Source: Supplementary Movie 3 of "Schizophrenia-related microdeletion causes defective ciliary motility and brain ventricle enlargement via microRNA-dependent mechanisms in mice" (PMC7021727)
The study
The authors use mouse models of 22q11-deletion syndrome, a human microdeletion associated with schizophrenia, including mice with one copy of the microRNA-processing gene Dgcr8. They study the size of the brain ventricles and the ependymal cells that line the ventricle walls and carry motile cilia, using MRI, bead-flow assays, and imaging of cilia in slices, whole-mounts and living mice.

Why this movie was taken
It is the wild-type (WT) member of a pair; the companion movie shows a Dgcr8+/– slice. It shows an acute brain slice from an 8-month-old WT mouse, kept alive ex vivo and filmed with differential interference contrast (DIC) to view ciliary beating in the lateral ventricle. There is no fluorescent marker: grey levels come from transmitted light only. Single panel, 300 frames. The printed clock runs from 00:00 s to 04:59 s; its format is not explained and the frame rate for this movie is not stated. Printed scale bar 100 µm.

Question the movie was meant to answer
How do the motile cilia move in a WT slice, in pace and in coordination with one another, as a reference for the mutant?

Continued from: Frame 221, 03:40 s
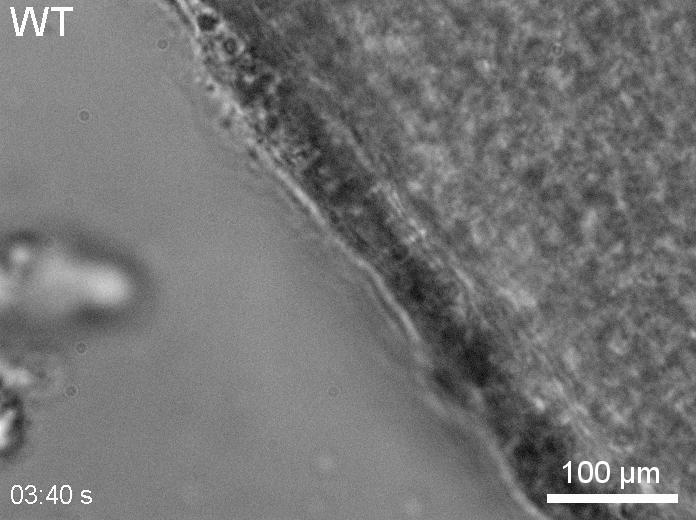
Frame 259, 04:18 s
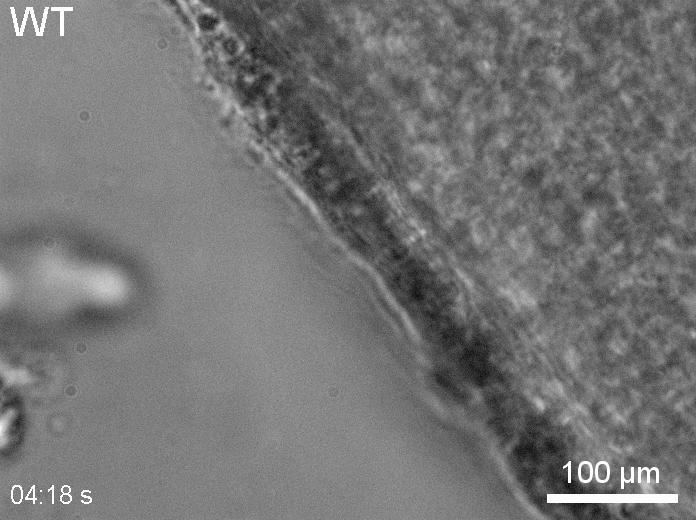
The fluid off the ependyma still streams one way, and slows further from the wall. The small bright body crossing the blurred body slows to about 2–3 µm per frame by 03:46 and is out of view by 03:53. A pale blur, about 95 µm off the lower lining at 03:40, is one particle on much the same course. It starts at over 20 µm per frame, falls to about 10 by 03:54, and moves 5–8 µm per frame as it reaches the blurred body's interior, almost 190 µm from the wall, at 04:05. A second pale particle behind it slows alike, from about 20 to 8 µm per frame.

These tracers again lose speed with distance, favouring ciliary pumping over bath flow. They outpace the two-lobed body at similar distances, so depth matters too. A faint ring that has drifted from about 200 to 250 µm out slows to about 2 µm per frame by 04:18 and heads more directly away from the tissue, suggesting weak, spreading outer flow.

Wisps along the fringe still vary over fixed epithelium, so beating probably continues without rundown; phase between tufts remains unresolved.

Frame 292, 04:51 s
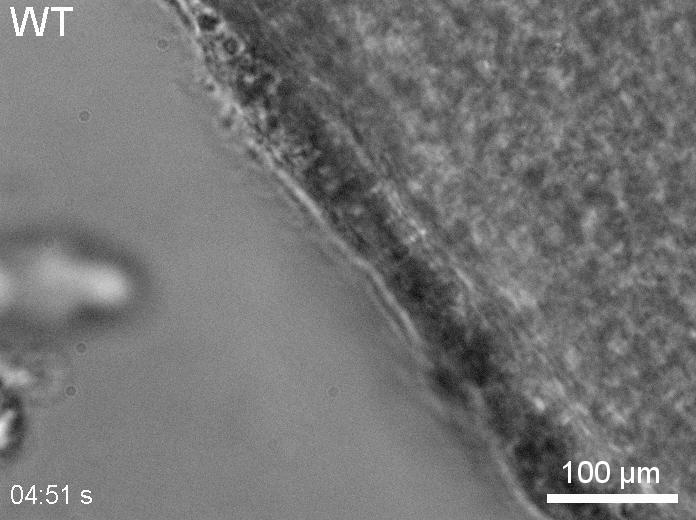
A dark, out-of-focus body creeps along the lower ependymal lining, so the fringe over the small recess can no longer be read as ciliary movement alone. The body lies about 5 µm off the lining at 04:19 and 15 µm by 04:43, moving up along it at about 4–5 µm per frame. That is the tracers' direction but far below their near-wall pace, so it may touch the cilia or lie at another depth. At 04:45–04:51 a second, larger shadow, over 100 µm long, spreads across the recess from the tissue side. The pale rim bows, fades and breaks into thin lines as these pass, so much of that change is probably optical.

A faint disturbance also drifts across the parenchyma toward the lumen from 04:26, at about 8 µm per frame, without moving the tissue beneath. It is probably debris above or below the slice, carried on a different heading from the near-wall stream.

Elsewhere, wisps along the upper lining still change over still cells and repeat a little over every two frames, so beating probably continues. Phase between tufts is unresolved. The outer ring creeps on outward at 1–2 µm per frame, then is lost.

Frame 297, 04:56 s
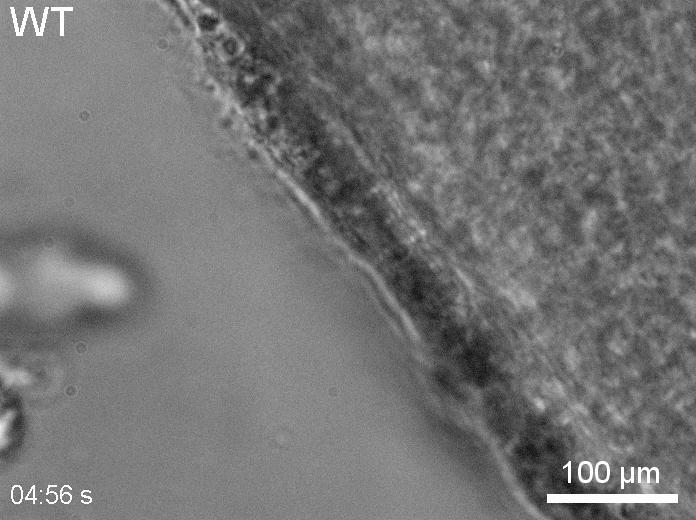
A large out-of-focus shadow, over 100 µm long, deepens over the small recess in the lower lining and moves from the tissue side into the lumen, so the fringe there is poor evidence of beating. The fringe frays into fine strands at 04:54 and gathers into a pale, outward-bowed rim at 04:55–04:56 while the shadow covers it, and the dark cells at its base hold position. The cilia may still be moving there, but a passing body bending the light could make the same forms. The fringe still changes from frame to frame over still cells further up, where no shadow lies, so other tufts are probably active; their phase stays unresolved.

A very faint ring off the lower wall reports flow again. It moves along the wall and slightly outward at about 24 µm per frame, roughly 105–120 µm out. That is near the top of the range for earlier tracers at this distance, as expected if depth and position along the wall vary while the same wall-driven stream persists. Bath flow in this layer is still not excluded.

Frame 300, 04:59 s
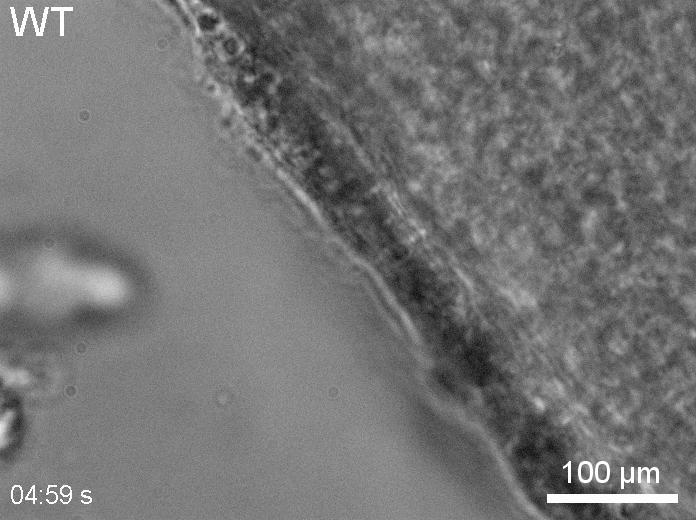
The ependymal cilia are probably still beating as the recording ends, and fluid beyond them keeps its direction. The better evidence now comes from the upper and middle lining, where the fringe keeps changing over still cells with much the same vigour as at the start. Over the recess in the lower lining, oblique strands at 04:57 give way to a pale, outward-bowed rim by 04:58–04:59, but the large out-of-focus shadow still lies across it and spreads into the lumen, so this need not be a shared stroke of neighbouring tufts.

The faint ring is a single particle: it goes from about 125 to 145 µm off the wall, diverging by about 20°, in steps of roughly 19, 19 and 16 µm per frame. It slows with distance as earlier tracers did, so ciliary pumping remains likelier than bath flow.

The frame rate is unknown, so these speeds stay per frame. Parts of the fringe have kept a recognisable rhythm of two to four frames per cycle. Sampling a beat of tens of hertz only once per second would probably have blurred that rhythm away, so the clock's units are probably not whole seconds.

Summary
Ependymal cells line the lateral ventricle and carry tufts of motile cilia. Axonemal dyneins bend these cilia using ATP and, as known from other work, aligned tufts push cerebrospinal fluid along the wall. In this WT slice the ciliary fringe changed form throughout (00:00–04:59) while the cells beneath held still, with steady vigour, so the cilia probably beat without visible rundown. The change was rhythmic in places. The fringe repeated about every 2–2.3 frames at the irregular upper lining, every 4 frames on the smooth lining just below, and every 2.5–3 frames further down.

Suspended particles crossed the lumen through most of the recording, up along the wall and outward. Pooled over many tracks, their typical step fell from about 23 µm per frame at 30–60 µm off the wall to 12 at 120–150 µm and 2 beyond 240 µm. The fastest, a dark fragment, went about 100 µm in one frame (02:46–02:47), then slowed to 7 µm per frame by 03:06. Broad out-of-focus shadows moved down or across the wall instead (01:25–01:45, 01:41–01:53 and 04:26–04:51), so another layer of fluid probably moved differently. Fast flow beside the tissue and a different heading elsewhere favour ciliary pumping over bath flow, without proving it. The large blurred body stayed put.

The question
The movie answers this partly. The WT cilia are probably active along much of the wall, and the graded stream supports effective pumping. Pace is known only per frame. A beat faster than half the frame rate would appear slower, and the frame rate is not given. Ependymal cilia in other slices beat at tens of hertz (PMC3555703, PMC5651853), and sampling these once a second would probably erase the rhythm, so the clock is probably not in minutes and seconds. The cadence also drifted by 15–20% at two sites, in a direction that cannot be read. Coordination looks local: stretches of lining kept different cadences, and along the upper and middle wall fringe movements were alike over only about 4 µm, with no clear shared phase beyond 10–15 µm. One-way flow implies a shared stroke direction but not synchrony. As a mutant reference, it needs the true frame rate.

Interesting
First, tracers slow steeply and turn away from the wall, from about 10° near it to 50° far out. Cilia may drive a wall jet that spreads into the lumen, and the shadows could be its return current or separate bath flow. I am fairly sure of the pattern and less sure of the cause, since tracers at similar distances differed. Tracking beads in three dimensions, with perfusion off and before and after dynein inhibition, would test it.

Second, neighbouring stretches of lining keep different cadences. They could hold patches of cells with their own beat rates, or one fast beat could be sampled differently as it varies slightly. Confidence is moderate in the rhythm and low in its meaning. Imaging at 200 or more frames per second with cross-correlation between tufts would decide.

Third, a dark body crept along the lower lining (04:19–04:43), and a larger shadow then crossed the recess (04:45–04:59) as its fringe bowed and frayed. This could be passing debris bending the light, or debris that also pressed on the cilia. I favour the optical reading. Focusing through the depth of the slice at that site would test it.

